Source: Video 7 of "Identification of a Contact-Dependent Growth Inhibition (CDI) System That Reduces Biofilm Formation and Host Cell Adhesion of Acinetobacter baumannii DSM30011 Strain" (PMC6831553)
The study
CDI systems deliver the C-terminal part (CT) of a large CdiA protein into neighbouring bacteria; a partner protein, CdiI, is the predicted immunity protein. The authors produce the CT domains of the strain's two CdiA proteins inside Escherichia coli, with or without CdiI, and follow the cells by live microscopy.

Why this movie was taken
It belongs to the CdiA1-CT series, which compares cells with and without the partner. Here E. coli MG1655 carries plasmids for CdiA1-CT (arabinose-induced) and its cognate CdiI1. Red is HU-mCherry, a DNA-binding, histone-like protein that reports nucleoid organisation; it appears over a grey, apparently phase-contrast, image. Single panel, wide-field, microfluidic chamber at 37 °C with 1% arabinose medium, imaged every 10 min; printed clock 0 to 190 min. Scale bar 5 µm. The paper does not identify the dark object near the centre.

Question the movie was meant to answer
When CdiA1-CT is produced together with CdiI1, what happens over time to nucleoid organisation, cell shape, growth and division?

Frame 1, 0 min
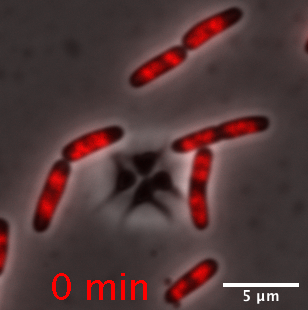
The system is a small group of *E. coli* cells made to produce a neighbour-killing toxin domain from the inside. CDI bacteria normally deliver CdiA-CT into other cells on contact, and kin survive because CdiI, the predicted immunity protein, probably binds and blocks the toxin. Here arabinose drives CdiA1-CT in the cytoplasm, so delivery is bypassed and the test is whether CdiI1 can neutralise it. HU-mCherry coats the chromosome, so a toxin acting on DNA, directly or indirectly, should show as compacted, scattered or lost nucleoids. Blocked division should show as filaments, and arrested growth as cells that stop lengthening.

At this point the cells look like a healthy, unsynchronised, cycling population. They are smooth rods, mostly about 4 to 5 µm long, with HU confined to lobed central nucleoids and largely absent from the poles. One cell beside the dark object holds two separated nucleoids, so its chromosomes have segregated. Its touching neighbour is pinched between two nucleoids, which places division in the DNA-free gap, and two end-to-end pairs appear to have just divided or nearly so. The dark object carries no HU signal and cannot be read as a cell. This is only a baseline: toxin may not have accumulated yet, so protection remains untested.

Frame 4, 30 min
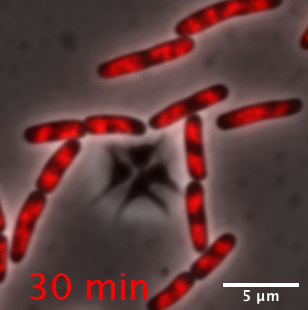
The cells keep growing, segregating chromosomes and dividing, with no sign yet of a toxic CdiA1-CT effect. Five divisions are completed or nearly so: the pinched cell separates by 10 min and its vertical neighbour by 20 min. The pair left of the dark object and the lowest cell then pinch at 20 min and look split by 30 min. Each cut falls in an HU-poor gap, so division still follows segregation. The lowest cell lengthens from about 4.2 to 6.0 µm in 20 min and the left pair grows as fast, so most cells double in roughly 40 min. One upper cell is slower, going from about 4.5 to 6.7 µm in 30 min, nearer 50 min.

The left daughter of the first division is more telling: its lobed nucleoid resolves into two well-separated masses within about 20 min, so segregation proceeds after the movie began.

The upper two cells remain undivided at about 6.5 to 7 µm, with separated or multi-lobed nucleoids. They are probably nearing division, though early filamentation is not excluded. CdiI1 neutralising the toxin would explain this, but so would too little toxin so far.

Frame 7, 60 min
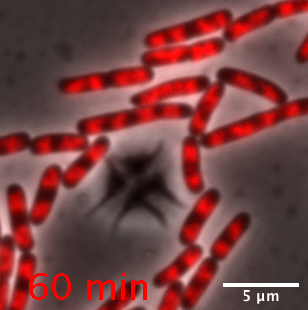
The cells are still cycling at much the same pace. Nine of the eleven rods that can be followed have split since 30 min, giving mostly 4 to 6 µm daughters. Both upper cells are among them, splitting by 40 and 50 min, so their earlier length was the end of a normal cycle and not filamentation. Daughters of the slow upper cell lengthen from about 4 to almost 6 µm in 20 min, doubling in roughly 35 to 40 min. That matches the faster cells before 30 min, so this lineage catches up; the population as a whole shows no clear change in growth rate.

The two exceptions are the rod above the dark object, which grew from about 4 to 7.5 µm, and the rod to its right, now over 7 µm. Both hold several separated HU masses, so segregation is running ahead of division. That could be ordinary variation in division timing or the start of a septation delay; the first rod's sister has already divided. Elsewhere, daughters inherit distinct, lobed nucleoids. This fits CdiI1 protection, though the movie does not show how much toxin is present.

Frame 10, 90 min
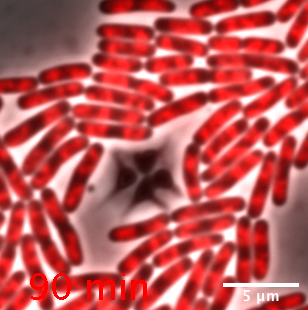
The population passes from separate cells to a crowded, dividing monolayer, still with no sign of CdiA1-CT toxicity. Both long rods I flagged divided by 70 min, so their multiple HU masses were probably segregated chromosomes awaiting a slightly late septum, and a septation block now looks unlikely. The upper cells also split by 70 min.

Cell number in view rises well over twofold in 30 min, more than a 35 min doubling allows. Cells were therefore probably also pushed in from outside the field, especially between 80 and 90 min, when the right side fills abruptly and lineages can no longer be followed. Growth pressure in a shallow chamber probably packs the rods side by side.

Most cells are smooth rods of about 3.5 to 6 µm, with no filaments or evident DNA-free cells. HU still marks one or two lobed nucleoids with clear poles. It looks somewhat more diffuse in places, but neighbouring cells' light and a focus shift could explain that. Sustained proliferation under induction fits CdiI1 neutralising the toxin.

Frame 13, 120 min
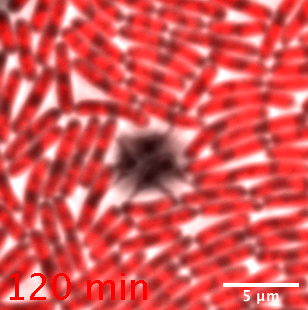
The cells keep cycling fast enough to close the monolayer around the dark object, and a lineage beside it shows a nearly complete cycle. The rod to its left, about 4.8 µm long with two HU masses at 90 min, divides through its HU-poor middle by 100 min. Both 3 µm daughters then lengthen to about 4.3 to 4.8 µm by 120 min, a doubling time near 35 min and no slower than in the first half hour. Each resolves its nucleoid into two separated masses. Segregation and elongation are therefore proceeding two hours into the movie, with no sign of a block.

Elsewhere, growth pressure probably drives the inward flow and side-by-side alignment, and bends a few rods where they meet neighbours. Most rods remain about 3 to 6 µm, without obvious filaments or DNA-free cells. HU looks hazier, most of all in the dense right half, but the dark object blurs too and the HU signal there reaches the display's ceiling in places, so this cannot be read as nucleoid dispersal.

Too little toxin becomes a less comfortable explanation with time, but only the CdiI1-free comparison can exclude it.

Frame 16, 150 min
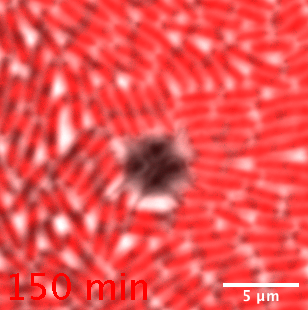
The cells continue dividing at first, then seem to become smaller as the monolayer tightens. The paired-nucleoid rods left of the dark object, between 4 and 5 µm at 120 min, appear by 130 min as short rods of about 3 µm, so their segregation led to division. Crowding and flow then prevent reliable tracking.

By 150 min many rods, clearest right of the dark object, are only about 2.5 to 4 µm and look slightly slimmer. *E. coli* becomes smaller when growth slows, so local nutrient depletion or compression is a plausible cause, though tilted cells, blur at the cell edges or a mild toxin effect could contribute. The number of nucleoids in these cells cannot be judged: overlapping light from the dense layer drives the HU signal to the display's ceiling there, so one even mass per rod is just what any crowded cell would show. Left of the object, where the layer is looser and HU is mostly below that ceiling, HU-poor gaps still separate nucleoids.

A division block would lengthen cells, yet no clear filaments appear. The shortening therefore argues against it, and CdiI1 protection remains the favoured reading. Pressure also stacks the rods into ordered rows and closes most gaps, except a pocket just below the dark object, which probably shields it from incoming cells.

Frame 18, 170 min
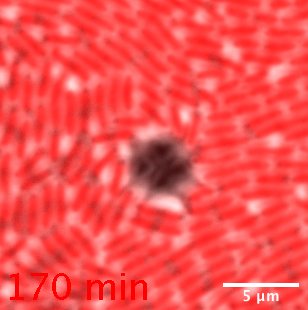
The cells keep adding or importing biomass into a nearly full layer, and the last loose region, left of the dark object, packs into order. Its criss-crossed, partly tilted rods with open gaps are still disordered at 160 min. By 170 min many stand side by side in flat palisades, and most gaps have narrowed. Growth pressure probably drives this: rods to the right turn together from nearly level to slanted rows, and the sheltered pocket below the object shrinks. Growth in place and inflow cannot be separated here, so this does not give a division rate.

Most rods remain short, roughly 2 to 3.5 µm, without filaments, as expected if division continues while growth slows under crowding. One pair hints at the chromosome cycle: two rods about 3 µm long lie stacked below the pocket, and HU is weaker across the middle of both while their outlines are still unbroken, so they have probably segregated nucleoids but not divided. Elsewhere HU is at the display's ceiling in most of the cell area, so its even look says nothing about nucleoid number, compaction or loss. Cell shape still fits CdiI1 protection; nucleoid organisation can no longer be used to test it.

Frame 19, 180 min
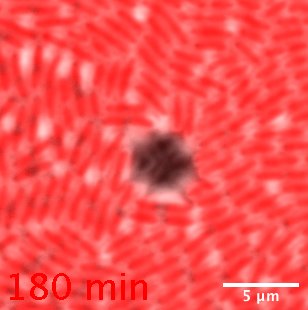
The cells keep rearranging into aligned bundles, and at least one late division can be followed three hours into the movie. Below the object's sheltered pocket, the two stacked rods that were unbroken at 170 min now carry a break at mid-cell: clear in the lower rod, shallower in the upper one. The breaks fall near where HU was already weak, so segregation was followed by division in the lower rod and probably by a nearly finished septum in the upper. The halves are only about 1.5 to 2 µm long, so the cells now divide at a smaller size than early in the movie.

Left of the dark object, the last criss-crossed rods settle into a slanted palisade continuous with the rows below. Just above, two staggered rods slide into a stacked pair, and two splayed rods beside them become parallel. Growth pressure from cells filling a confined layer probably drives this, since stiff rods pack best side by side. Packing is not uniform: narrow gaps open among the upright rods farther left, so neighbours probably also shear apart as whole patches move.

Elsewhere rods remain short and without filaments, which still favours CdiI1 protection. HU now fills the display range in almost every cell, so nucleoid loss or dispersal could not be seen if it occurred.

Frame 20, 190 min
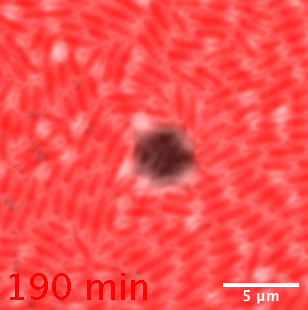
The cells end the movie still packing as short rods, with no late toxic turn in their shape. Just below the dark object the two stacked rods are now four short ones, each about 2 µm long, and the halves have shifted out of line. Independent movement shows that they are separate cells, which confirms the division seen beginning there by 180 min; it does not by itself show a new one.

The gaps among the upright rods farther left mostly close as their neighbours shift and tilt, so they were temporary packing faults and not sites of cell loss. A small wedge opens beside the object while the pocket below it narrows, consistent with patches sliding under growth pressure or inflow.

HU can no longer be read: its signal is at the display's ceiling across nearly the whole layer, and what look like HU masses are the cell bodies themselves. The final frame is therefore silent on nucleoids.

Over 190 min, sustained proliferation without filaments fits CdiI1 neutralising CdiA1-CT. The late shortening probably reflects crowding. Toxin activity itself must be established by the CdiI1-free comparison.

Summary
CdiA1-CT is a toxin domain, here made inside *E. coli* by arabinose induction together with CdiI1, its predicted immunity protein. If CdiI1 blocks the toxin, chromosomes should keep segregating and septa should keep forming between them. The cells did this. At 0 min they were separate rods, mostly 4 to 5 µm, with lobed HU-marked nucleoids and clear poles. Five divisions were complete or nearly so by 30 min, each in an HU-poor gap, and most cells doubled in about 40 min. Two rods over 7 µm long with several HU masses at 60 min had divided by 70 min. Between 100 and 120 min, daughters beside the dark object grew from 3 to about 4.5 µm and separated their nucleoids, a doubling near 35 min. Proliferation, probably with inflow, closed the monolayer. From about 150 min rods were shorter, mostly 2 to 4 µm, and growth pressure probably packed them into aligned patches through 190 min. HU saturates the display as the layer fills, first on the right, so late nucleoids cannot be judged.

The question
With CdiI1 present, cells kept organised nucleoids, rod shape, growth and division, without filaments. The movie answers this clearly up to about 120 min: 0 to 70 min shows followed divisions, and 90 to 120 min shows segregation, division and regrowth in one lineage. After 150 min it answers for cell shape only, plus one late division: two rods below the object, weak in HU at mid-cell at 170 min, become four between 170 and 190 min. Late nucleoid organisation and DNA loss remain unanswered.

Protection is only partly tested. In the CdiI1-free companion movie (Movie 5), two rods begin with HU spread evenly to the poles and do not clearly elongate over the first hour, a state not seen here. Yet neighbours with lobed nucleoids go on dividing, one lineage doubling in about 50 min. Proliferation alone is therefore weak evidence that CdiI1 is acting; the stronger contrast is the absence of arrested, HU-dispersed cells. Few cells are involved, and toxin level is not visible in either movie.

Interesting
1. Rods become shorter after 150 min. Nutrient limitation in the packed layer could slow growth and reduce size; mild toxin activity or tilt is possible. I am fairly sure of the shortening, unsure of its cause. Compare toxin-free cells at equal density and different flow rates, with HU exposure set for a full layer so DNA per cell can be measured.

2. Without CdiI1 only some cells look arrested, while others divide, if more slowly. This could reflect cell-to-cell variation in arabinose uptake or toxin level, or damage before imaging began. I favour variable toxin level, with low confidence. Track many lineages with a toxin-level reporter, with and without CdiI1.

3. Cells align into patches around the dark object, leaving a pocket below it until late. Similar four-lobed objects recur about 20 µm apart in companion movies, so it is probably a chamber post that shields cells from flow and pressure. Confidence is moderate for alignment and identity, low for mechanism. Map cell velocity and orientation around such posts, using growth-arrested cells under the same flow as a control.

